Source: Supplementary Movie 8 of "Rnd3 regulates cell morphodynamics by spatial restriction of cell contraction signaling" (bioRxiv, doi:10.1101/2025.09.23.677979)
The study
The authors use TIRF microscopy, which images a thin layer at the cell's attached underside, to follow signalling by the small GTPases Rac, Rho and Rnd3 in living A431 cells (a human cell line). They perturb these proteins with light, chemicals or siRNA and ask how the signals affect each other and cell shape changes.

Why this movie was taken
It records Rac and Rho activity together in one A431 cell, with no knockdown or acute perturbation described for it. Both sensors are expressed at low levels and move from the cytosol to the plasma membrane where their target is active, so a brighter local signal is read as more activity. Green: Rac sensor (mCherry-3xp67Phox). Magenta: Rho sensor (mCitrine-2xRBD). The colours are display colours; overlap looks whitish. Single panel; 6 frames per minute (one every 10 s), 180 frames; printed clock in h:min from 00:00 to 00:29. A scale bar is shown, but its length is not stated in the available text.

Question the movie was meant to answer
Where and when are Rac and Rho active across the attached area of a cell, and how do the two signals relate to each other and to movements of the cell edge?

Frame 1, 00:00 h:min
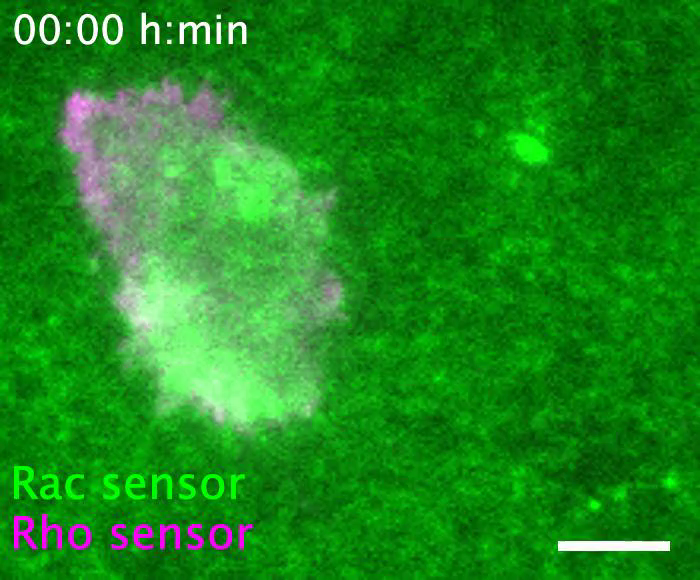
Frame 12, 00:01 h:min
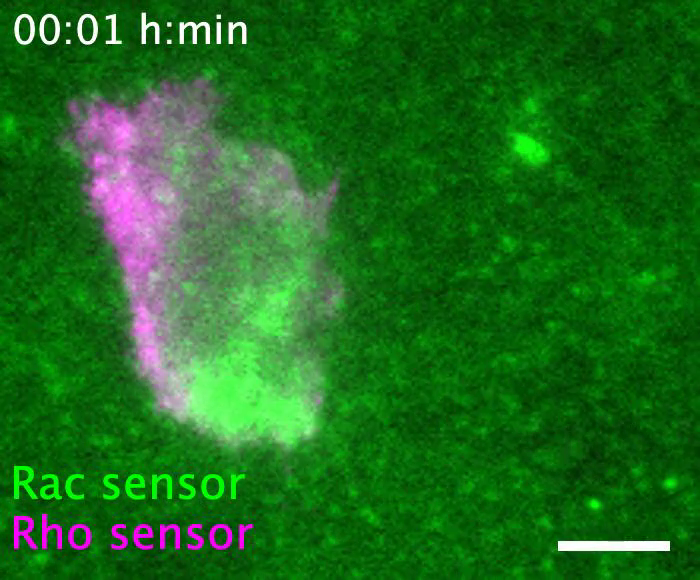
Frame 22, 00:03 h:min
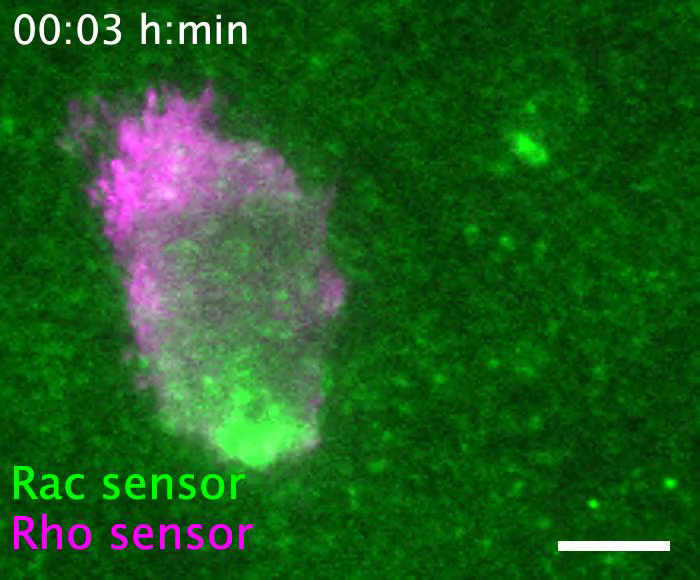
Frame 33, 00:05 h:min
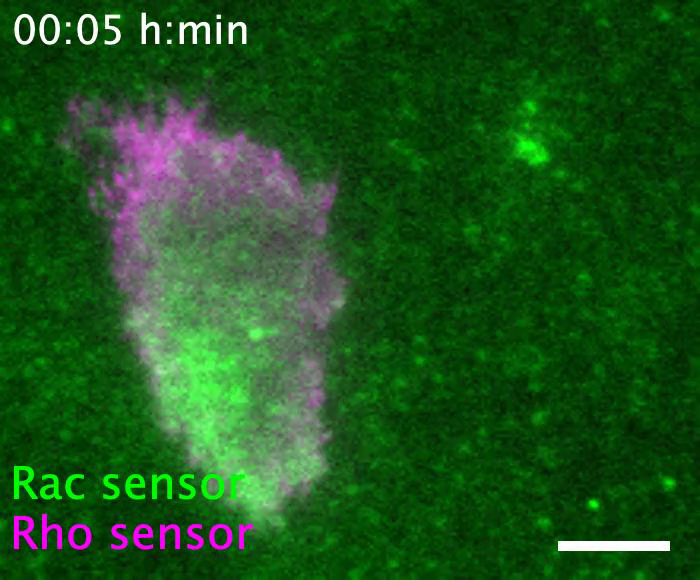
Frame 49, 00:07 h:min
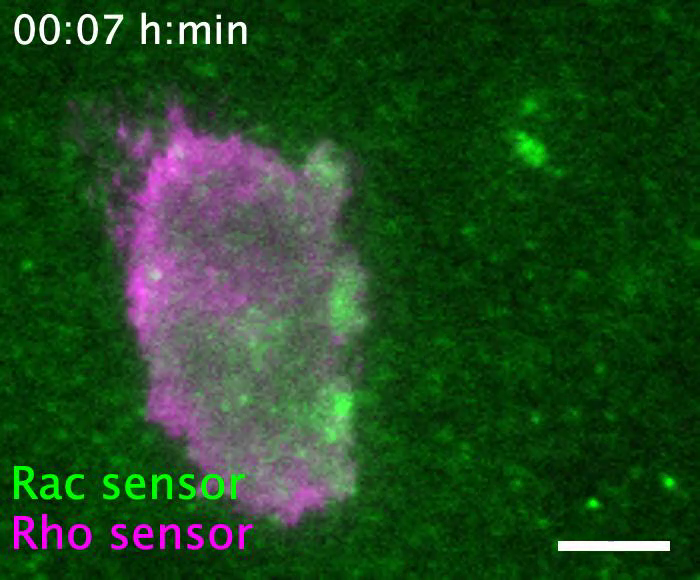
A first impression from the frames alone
A Rho-marked bump, present from the first frame, prefigures the dominant new front minutes before Rac ignites there. Frames: a small flank bump with local Rho signal stays in nearly the same place from the start to about 00:06. In several frames Rho fills its body while a whitish or Rac-tinted lip lies at its outer edge. At 00:07 Rac ignites inside it with Rho beside it, and it becomes the middle lobe that grows into the main wedge. The other two ignition sites also coincide with an existing corner or a briefly Rac-active flank site. Inference: the new front may be chosen by a standing local structure (adhesion, curvature, cortical actin or a poised Rac/Rho mixture) rather than by random Rac excitation. If general, Rho foci could forecast fronts.

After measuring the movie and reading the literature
Small bump later becomes a cell front
In one cancer cell a small bump on the side, slightly richer in the Rho signal than the edge next to it, sat still for minutes and then became one of three places where the Rac signal came on, but Rho-rich spots in this cell did not in general predict where Rac appeared.

The decisive test is missing. It needs many bumps in many cells with both sensors; this paper offers one such movie. What follows is one bump, one ignition, one cell.

A polarised A431 cell gives up its lower front and builds a new one on its right flank. The middle lobe of that front grows from a small bump present from frame 1. The bump is real: for 30 frames (5 min) it hardly moved, about 18 px proud of the flank. Its Rho signal was 1.31 times that of the flank beside it, in at least 43 of the first 44 frames. Rac there was flat until frame 46, then rose about fivefold by frame 56. It was one of three places where Rac came on within about a minute.

Three corrections follow. The Rho is high only beside a dim flank: it equals the cell median and sits at the 60th percentile of edge points with similar curvature. A lasting Rac-rich lip is not supported by the averages. And the flank was not still: in frames 31-45 the edge advanced 12 to 36 px over three stretches while Rac in them stayed near baseline, although a neighbouring site was Rac-bright. Without a volume marker, spreading and closer contact cannot be separated.

The wider claim, that Rho foci forecast fronts, came out unsupported in this cell. Low-Rac points with the most Rho lit up within 6 min in 16% of cases, the others in 23%, inside the null. The Rho-rich left edge was Rac-bright in 0 of 135 frames after frame 45. Movies 9 and 10 gave no clear prediction either. My strict onset detector missed the bump itself, so its null result (8 onsets) counts little.

Some measurements lean the other way. The Rho peak on the flank and the later Rac peak lie within about 13 px, and flank convexity matches the Rac profile beyond the shift null, whereas Rho does not. Rac rose in the bump some five frames before the flank just below. In frames 1-42, Rho-rich points lit slightly more often, and over the movie so did Rho-rich convex points, both within noise.

Best reading: an ordinary bump on a flank that became permissive, with one coincidence; a standing structure that biases the site remains open. Mechanism is untested. The paper does not describe the bump (Figs 6a and 7, text and supplement passages). Rho before Rac at protrusion onset is known on a 20-30 s scale (PMC8942371).

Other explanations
1. A standing structure (adhesion, cortical actin or geometry) biases Rac onset, Rho a bystander: about 28%. For: fixed place, early onset in the bump; along this flank the convexity profile matched the Rac profile at r 0.55-0.63, beyond the 95% shift limit (0.47-0.53) in 3 of 3 time blocks, which are not independent. Against: whole-perimeter convexity gave no excess (20% vs 22% at 6 min), correlation with later Rac 0.25-0.29 within 1.8 null SD. No adhesion or actin marker.
2. Rho itself primes Rac locally: about 7%. For: Rho and Rac profiles along the flank r 0.42-0.63; convex points with high Rho lit more often (24% vs 19% at 6 min, 15% vs 9% at 3 min; null SD 0.13, 0.10); the early frames above. Against: the flank correlation is inside the shift null in 3 of 3 blocks; whole-movie Rho gives no positive prediction; PMC10724141 reports that RhoA activation inhibits Rac.
3. The bump's Rho is largely closer contact or more membrane in the TIRF field: about 5% as the whole account, plausible as a contributor. For: no volume marker, Rho only 1.02x cell median. Against: Rac baseline there was 0.91x flank, not raised along with Rho.

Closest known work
Nearest, PMC8942371 (opened, passages): high RhoA-GTP at the edge 20-30 s before Rac1-GTP rises at protrusion onset, thousands of edge events. Same order; seconds, not a bump standing over 7 min.
PMC10724141 (opened, passages): same lab, A431; Rac in protrusion, then Rho in retraction; Rac stimulates Rho, Rho inhibits Rac. No forecast of a front from a Rho bump in the passages read.
PMC7380942 (opened, passages): Rho activates Rac through DIA at the leading edge; a mechanism for Rho before Rac, no standing bump in the passages read.
PMC13279283 (opened, passages): Rho contraction triggers Rac and blebbing at the opposite end; not tested here.
PMC4766498 (opened, passages): RhoA reappears in stalling and stays on in retraction.
PMC8479871 (abstract only): local curvature pins excitable waves, a known kind for a geometric reading. PMC10553818 (abstract only): local negative feedback of Rac in re-orientation.
Left as new: one example of a long-standing edge bump becoming a Rac site in this cell.

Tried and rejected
First edge mask (threshold 28) sat outside the rim; replaced by a tighter mask and half-maximum edges. The polar onset detector merged sites and moved with the centroid; the fixed-space detector that replaced it did not return the bump, so neither is a sound onset count. Per-frame null SDs in a check were not valid for averaged correlations; redone with one shift for all frames. A check returned nothing and was rerun in parts. The flank-profile test failed in a check and was run in a check. Most lower-left edge points under the label text were excluded. Ignition fractions pool neighbouring edge points, so the shift null, not the point count, sets the error.

